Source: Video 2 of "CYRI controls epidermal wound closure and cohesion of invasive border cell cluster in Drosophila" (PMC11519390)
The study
The authors examine CYRI, the single Drosophila homolog of mammalian CYRI-A/CYRI-B proteins, which bind the active form of the small GTPase Rac1. They study it in cultured cells, macrophages, pupal epidermis and ovarian border cells.

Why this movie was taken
Their antibody did not give specific staining of the endogenous protein by immunofluorescence, so they used CRISPR/Cas9 to insert GFP at the 3' end of the cyri gene in cultured Drosophila S2 cells. The cells make CYRI-GFP from its own locus, at a very low level, so the signal is weak and noisy. No other treatment is mentioned. Live imaging on a Leica TCS SP8 confocal, one image every 5 s for 2 min (24 frames), played at 10 fps. Three unlabelled panels lie side by side, apparently three different cells of the same line. The display is greyscale on a light background; darker presumably means more GFP, though the caption does not say so. No clock or scale bar is visible.

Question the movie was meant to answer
Where is endogenous CYRI found in a living S2 cell, and how does its distribution change over time?

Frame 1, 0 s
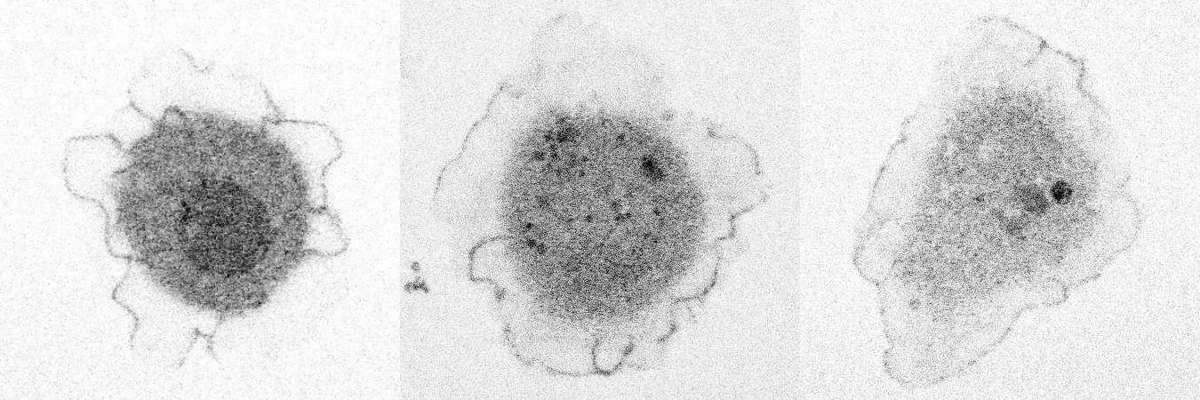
These S2 cells, a macrophage-like Drosophila line, spread by pushing out thin lamellipodia around a thick central body. In work on flies and mammals, active Rac1 at the plasma membrane switches on the SCAR/WAVE complex, which drives Arp2/3 to build branched actin. Mammalian CYRI proteins bind the same active Rac1 and restrain that signal, helping protrusions stall, split and turn over. The movie asks where CYRI made at its natural level sits, and whether it comes and goes as the edge moves.

All three cells are already spread, and CYRI-GFP forms a thin, uneven line along much of their scalloped lamellipodial margins, while the sheets behind are almost empty. That suggests recruitment to the edge, although folded membrane could also thicken the line. The line is not obligatory: the second cell's broad upper sheet has almost none, unless its rim lies out of focus. Elsewhere in that cell the line curls into a loop at the margin, probably a ruffle or early macropinocytic cup. The cell bodies hold a diffuse pool, helped by their thickness; in the first cell a denser rounded region is probably the nucleus. Compact puncta, most numerous in the second cell and largest in the third, could be CYRI-bearing vesicles or autofluorescent granules. A single frame cannot show which edges are advancing or retracting.

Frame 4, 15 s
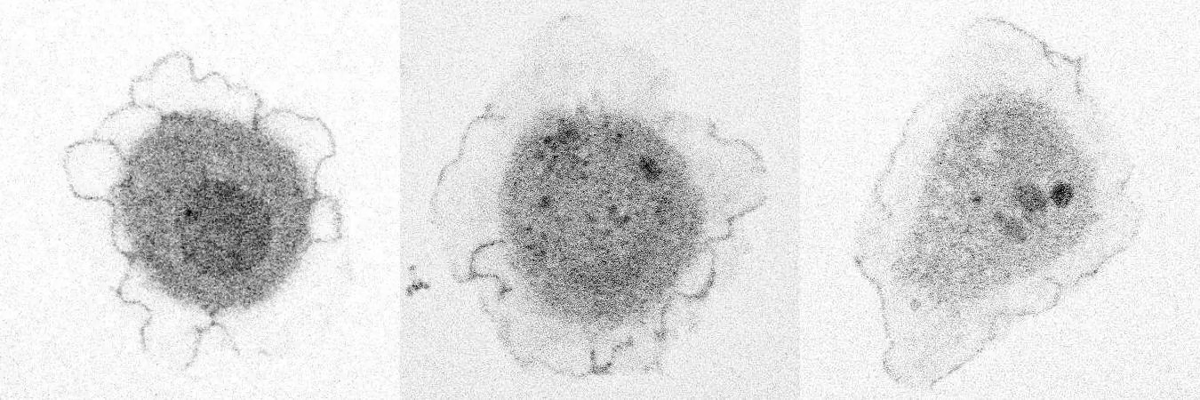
The lamellipodial edges are remodelling within seconds, and in the first cell CYRI-GFP mostly marks membrane that is drawing in. Its upper lobe, only partly outlined at the start, shows a clear two-lobed margin by 5 s; the broader half then sinks toward the body and breaks into smaller scallops by 15 s. Around this cell, over half of the traced edge segments move inward from one frame to the next and only about one in eight moves outward. Local bursts of Rac1-driven branched actin, each soon checked, would produce such scalloping, but neither Rac1 nor actin is labelled here.

The second cell shows the converse. On its right flank a faint sheet spreads out beyond a strongly lined fold, with no CYRI line at its own front, so advancing membrane can lack it, unless the rim is out of focus. Its marginal loop narrows and collapses into short, broken segments. That fits a ruffle folding back or a cup closing, though no vesicle can be followed inward.

In the third cell, two rounded bodies beside the densest one stand out slightly more only because the cytoplasm fades, probably by bleaching; their own signal does not rise. The first cell's presumed nucleus keeps the same excess over the cytoplasm.

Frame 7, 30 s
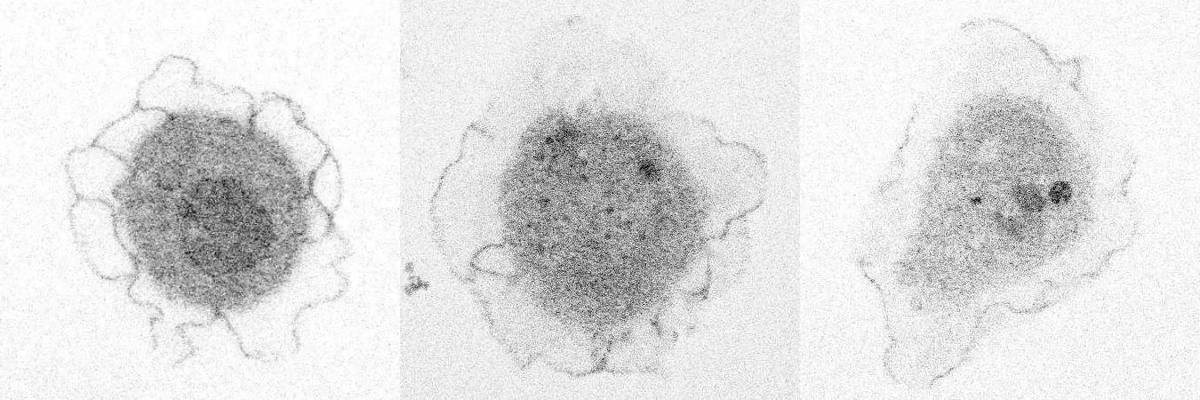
The first cell is filling gaps in its margin with new lobes, and CYRI-GFP sharpens on their rims as they stop advancing. At the lower right a hazy sheet without a clear edge has spread by 20 s; the continuous CYRI line that forms by 30 s lies closer to the body than that hazy front did. On the left, a gap still open at 20 s holds a rounded, CYRI-lined lobe by 25 s, which is already narrowing by 30 s. CYRI arriving as protrusion stalls would fit a brake recruited by active Rac1, but a rim that lifts into focus as it folds back would look similar.

Meanwhile part of the upper lobe draws back toward the body, still outlined. On the right, a new lobe bridges the cleft between its neighbours, and the line is thicker where they meet, probably from two apposed membranes rather than extra CYRI.

In the second cell the right-hand sheet keeps spreading, still without a continuous rim, while the lower-left loop narrows into an oval against the body, perhaps a folding ruffle; no detached vesicle is seen. The third cell is remodelling too: the CYRI line on its lower flank bends inward into a notch from 15 s, leaving a faint, unlined sheet outside it.

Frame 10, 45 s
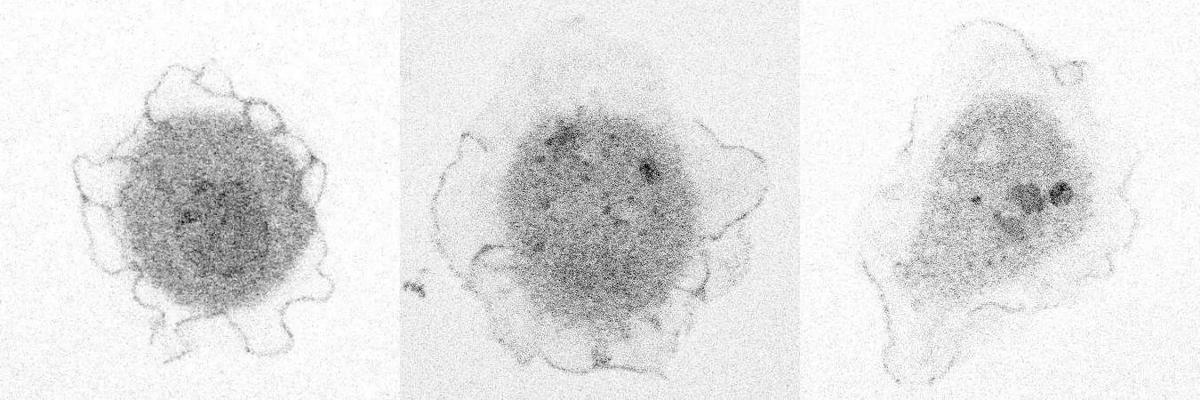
The first cell now pulls in more membrane than it pushes out, and CYRI-GFP stays on the withdrawing margin. Its upper-right lobe shrinks steadily to a small, CYRI-lined ring by 45 s, while the neighbouring sheets and the left-hand lobes draw closer to the body; about two thirds of the traced edge segments move inward at each step. CYRI persisting on retracting edges would fit a brake on Rac1, but the protein could also simply be carried in with folding membrane. Protrusion has not stopped: a small new bulge beside the upper lobe is already outlined at 45 s.

The second cell's right-hand sheet slows, and only now does its rim gain a broken, beaded CYRI line, so the line follows the advance rather than leading it. Its oval loop persists, so such folds need not resolve quickly.

In the third cell, a short spur on the upper-right margin curls into a hook and then a nearly closed ring. This is probably a ruffle folding into a macropinocytic cup, although it remains at the edge and no uptake is seen. On the lower flank the CYRI line moves inward while a faint sheet stays spread beyond it, more like a ruffle travelling back than a whole sheet withdrawing.

All cell bodies fade steadily, most likely by bleaching; the first cell's presumed nucleus fades in step with its cytoplasm.

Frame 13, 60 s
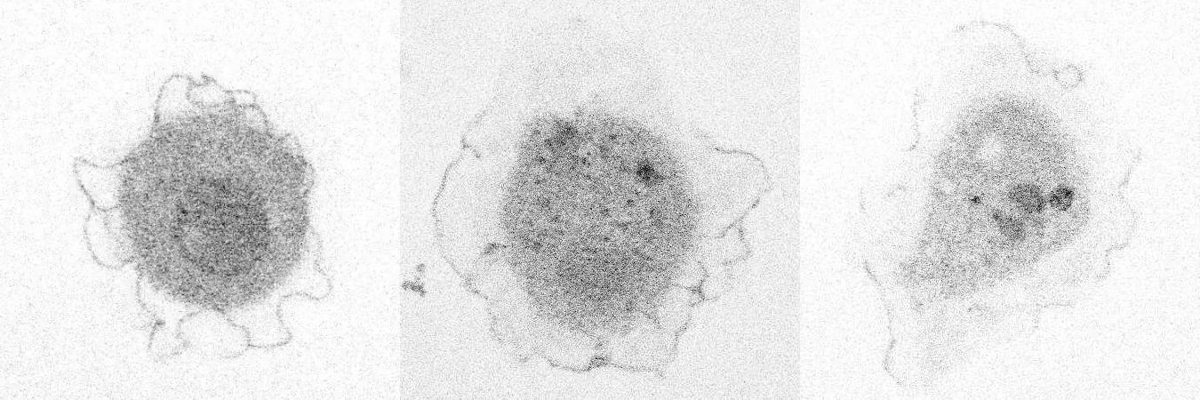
CYRI-GFP stays on folds as they resolve, and these cells resolve them at very different rates. In the first cell, the small lobes along the right flank flatten onto the body by 60 s, while the CYRI-lined ring at upper right opens into an arch and shrinks against the body. The upper lobe meanwhile folds into a new closed loop by 55 s, and a rounded lobe fills part of the lower margin by 60 s, so protrusion and withdrawal run side by side, probably as separate local cycles of Rac1 activity.

The second cell's long-lived oval loop collapses between 50 and 60 s into a short, dense streak, probably two apposed membranes, with no vesicle seen leaving it. Its right-hand sheet, which spread without a rim, is now outlined by CYRI almost all the way round and has stopped advancing.

The third cell's ring loses its outer spur but remains a compact circle at the edge, like a cup, still without visible uptake. Its link to the margin is faint at 50 s and visible again by 60 s, so gaps in such a weak line do not show separation. On the lower flank the CYRI line breaks up and disappears, while the faint sheet outside it remains.

Puncta along the border of the first cell's presumed nucleus may be perinuclear endosomes or Golgi.

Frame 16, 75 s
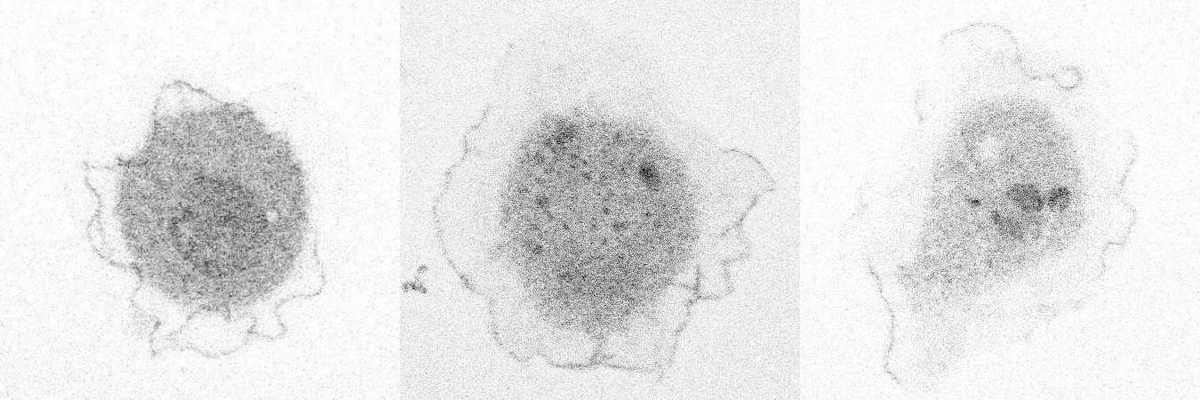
The first cell is smoothing its margin by flattening and merging folds, with CYRI-GFP on them until they reach the body. Its divided upper lobe loses its inner partitions one after another, leaving a single sloping arch by 75 s. On the left, the cleft between two lobes opens out into a more continuous outline, while a short, dense fold gathers on the body just above, probably stacked membrane. This fits local Rac1 activity dying down, but passive withdrawal would look similar. On the right flank, bare since the lobes flattened, a pale sheet spreads between 65 and 75 s with almost no CYRI line at its front, so new protrusion has probably begun there.

The small, round CYRI-poor space beside the presumed nucleus, glimpsed clearly at 40 and 50 s, now stays distinct. It is probably a vacuole or macropinosome drifting in and out of focus; it has no clear CYRI rim, and its origin cannot be traced.

In the second cell, the dense streak left by the collapsed loop fades away by 75 s, so CYRI may disperse once a fold resolves, or the fold leaves focus. The third cell's ring stays attached to the margin and hardly changes, making it a stable curl or stalled cup rather than one closing quickly.

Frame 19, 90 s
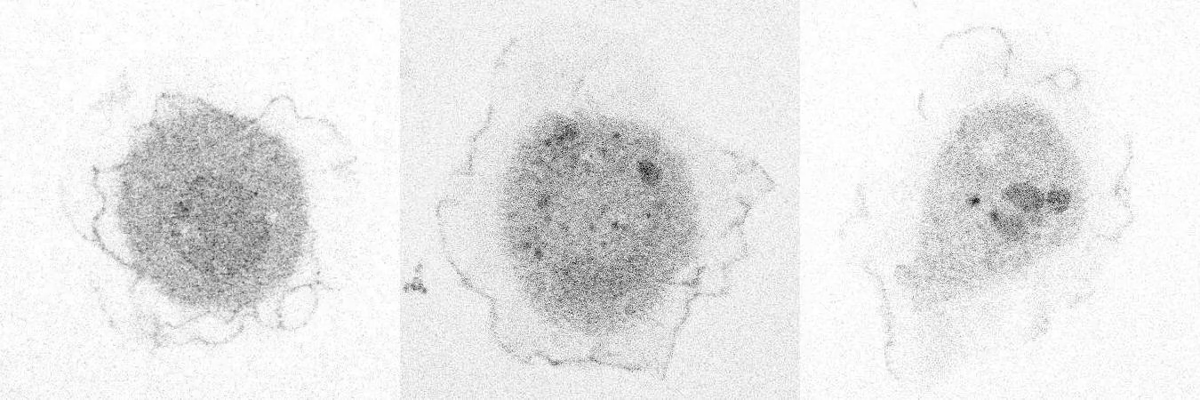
The first cell has switched back to protruding where it had recently withdrawn, and CYRI-GFP outlines the new sheet only after it has spread. On the right flank, the pale sheet of 75 s gains a CYRI-lined arch at its upper end by 80 s. That arch then sinks and scallops by 90 s, while the line lengthens along the flank and the sheet's lower part still has no clear rim. Renewed local Rac1 activity would explain the protrusion, and CYRI appearing as it stalls would fit a brake, although a rim coming into focus may contribute. Outside the old folds on the left, another faint edge appears from 80 s. The upper-left arch sinks toward the body meanwhile.

At the lower right, a new lobe fills the cleft between two older ones at 85–90 s. Its rim closes against theirs as a CYRI-lined ring, so this is probably meeting lobes rather than a cup; no uptake is visible.

The second cell's smooth left margin becomes kinked and notched from 85 s, and a CYRI line now appears along the side of its upper sheet, which had been almost bare. The third cell's ring persists, but its link to the neighbouring margin fades by 90 s. Without clear inward movement, this looks more like membrane leaving focus than a vesicle pinching off.

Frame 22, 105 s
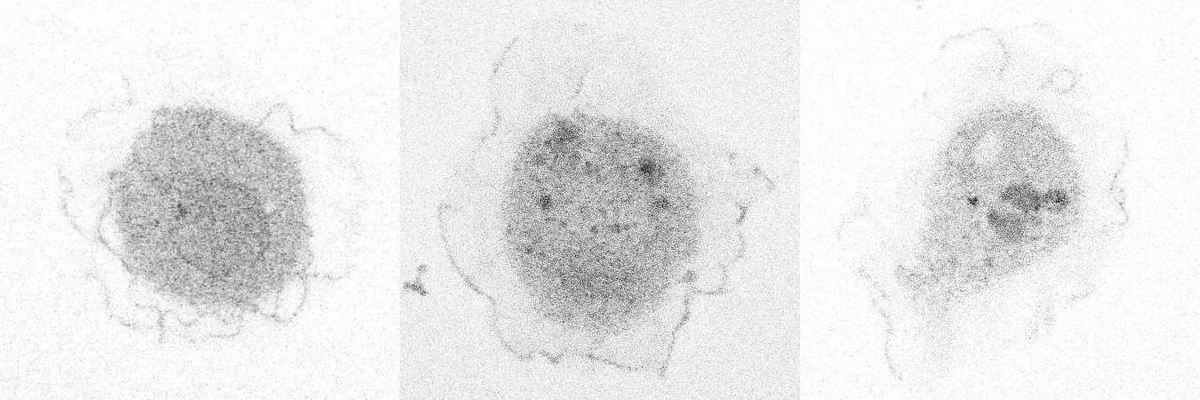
The first cell is spreading again on most sides, outside older folds that are still standing. Its left flank carries two nested CYRI-GFP-lined edges: the outer one, faint since 80 s, is clearer by 100 s but barely further out, while the inner loop stays against the body. A similar second edge forms below it. On the right flank the broad new sheet is outlined at both ends, with only a patchy, beaded rim between them by 105 s. Fresh Rac1-driven actin assembly could build these sheets, with CYRI collecting on their rims once they are extended, though sheets settling into focus would look similar. The upper-left arch finishes flattening onto the body, and its CYRI line merges with the body signal. The lower-right ring narrows but is still closed at 105 s, so the fold between the two lobes has neither opened nor been taken up.

The third cell's ring now shows only a short stub where it joined the margin, yet it stays round and moves little. It could be a newly closed macropinosome keeping its CYRI, but a cup attached out of focus remains possible.

The second cell's right-hand fold shortens into a compact patch, and its notched left margin smooths again.

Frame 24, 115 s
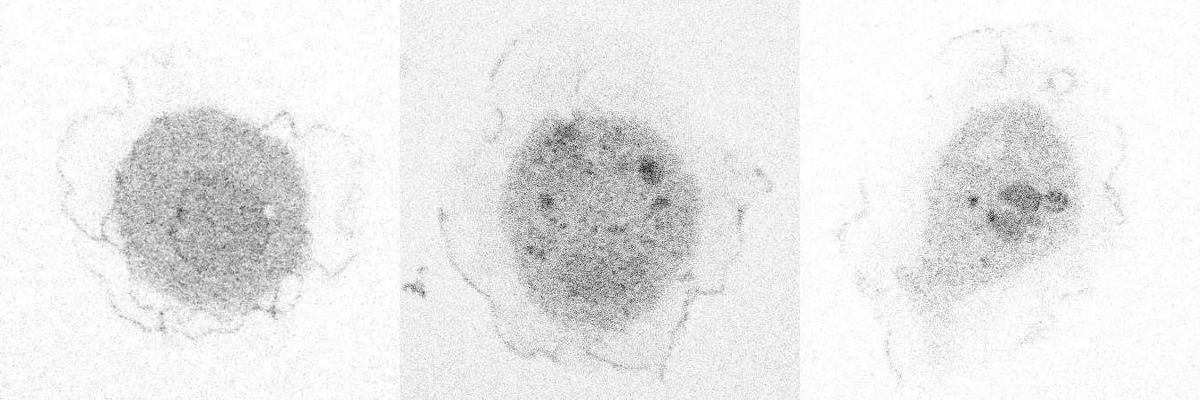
The first cell finishes swapping one edge for another on its left flank: most of the older inner fold flattens into the body by 110 s, leaving a small loop. The newer sheet outside extends around the upper left as a broad, scalloped lobe with CYRI-GFP traced along most of its rim by 115 s. The lobe's spread along the margin supports real protrusion over a focal shift alone, probably a new Rac1-driven actin cycle replacing a spent one. The right flank keeps its own broad sheet, sharply outlined below and patchily at its front. At the lower right, the narrowed ring still stands at 115 s, with a dense spot gathering where it meets the neighbouring fold, probably stacked membrane; no vesicle is seen.

The third cell's ring stays round but gains a denser clump on one side. It has moved toward the body by only about half its own radius since 45 s, so uptake remains unproven.

Edge lines in the second and third cells look fainter and more broken by 115 s. Bleaching is the likeliest main cause, because the body signal has fallen steadily by about a third in both and by nearly half in the first cell; some focus drift or CYRI loss could add to it.

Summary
S2 cells spread by pushing thin lamellipodia out from a thick body. In other work, active Rac1 drives this through SCAR/WAVE and Arp2/3, and CYRI proteins bind active Rac1 and restrain it. Here CYRI-GFP forms a thin, uneven line along many lamellipodial margins and folds in all three cells from 0 s, with little in the sheets behind and a diffuse pool in the bodies.

The first cell remodels fastest. It adds CYRI-lined lobes by 25–30 s, withdraws much of its right flank by 60 s, spreads a new sheet there from 65–75 s that gains a line from 80 s, and replaces its left edge between 80 and 115 s. In the second cell, an oval loop collapses to a streak by 60 s and is gone by 75 s, while a sheet on the right spreads without a rim to 30 s and is outlined by 60 s. In the third cell, the lower CYRI line folds inward and breaks up between 15 and 60 s, and a spur curls into a ring around 45 s that persists to the end.

Local cycles of Rac1 activity probably drive these changes, though neither Rac1 nor actin is labelled.

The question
The movie answers this partly. It shows clearly where CYRI-GFP is: at lamellipodial edges and folds, plus a body pool (0 and 30 s). The edge pool is dynamic and favours stalled or withdrawing membrane. In the first cell, over half of the traced edge segments move inward at each 5 s step and about one in eight outward. Several new sheets spread as pale, unlined areas before a sharp line appears (lower right, 20–30 s; right flank, 65–80 s; second cell, 0–60 s). The line then stays on folds as they flatten (45–75 s).

The movie does not show when CYRI arrives relative to Rac1 or actin, or whether it restrains them. Folded membrane could thicken the line, and a rim could enter focus as it lifts. Body signal falls steadily by a third to nearly a half, probably from bleaching, so late intensities cannot be compared directly. The first cell's presumed nucleus stays about 1.3 to 1.4 times denser than its cytoplasm, which could mean nuclear CYRI, cleaved GFP or background. No vesicle was followed inward, so presence on macropinosomes remains unproven.

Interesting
1. CYRI lines tend to appear near the outermost reach of a lobe and then move inward. This would fit a brake that collects as protrusion ends; on mammalian macropinocytic cups CYRI-A rises about 50 s after Rac1 (PMC8236918). Confidence in the inward bias is high in the first cell, but in its cause low. Imaging CYRI with a membrane marker and a Rac1 sensor or actin, and testing a CYRI that cannot bind Rac1, would decide.

2. The third cell's CYRI-lined ring lasts from about 45 to 115 s, moving inward by only half its radius and losing its visible link to the margin by 90 s. It could be a stalled cup or a closed macropinosome that keeps CYRI; mammalian CYRI-A stays on such structures for about 50 s on average (PMC8236918). Confidence in its persistence is high, but in its identity low. Fluid-phase dextran, a membrane marker and z-stacks would test this.

3. In the third cell, two rounded bodies lose only about a fifth of their signal and a small punctum almost none, while the densest body fades by nearly half, like the cytoplasm. The stable ones could be autofluorescent lysosomes and the fading one could hold CYRI-GFP. The difference is measured, its cause uncertain, since focus also drifts. Untagged S2 cells imaged identically, cyri RNAi and LysoTracker would separate these.

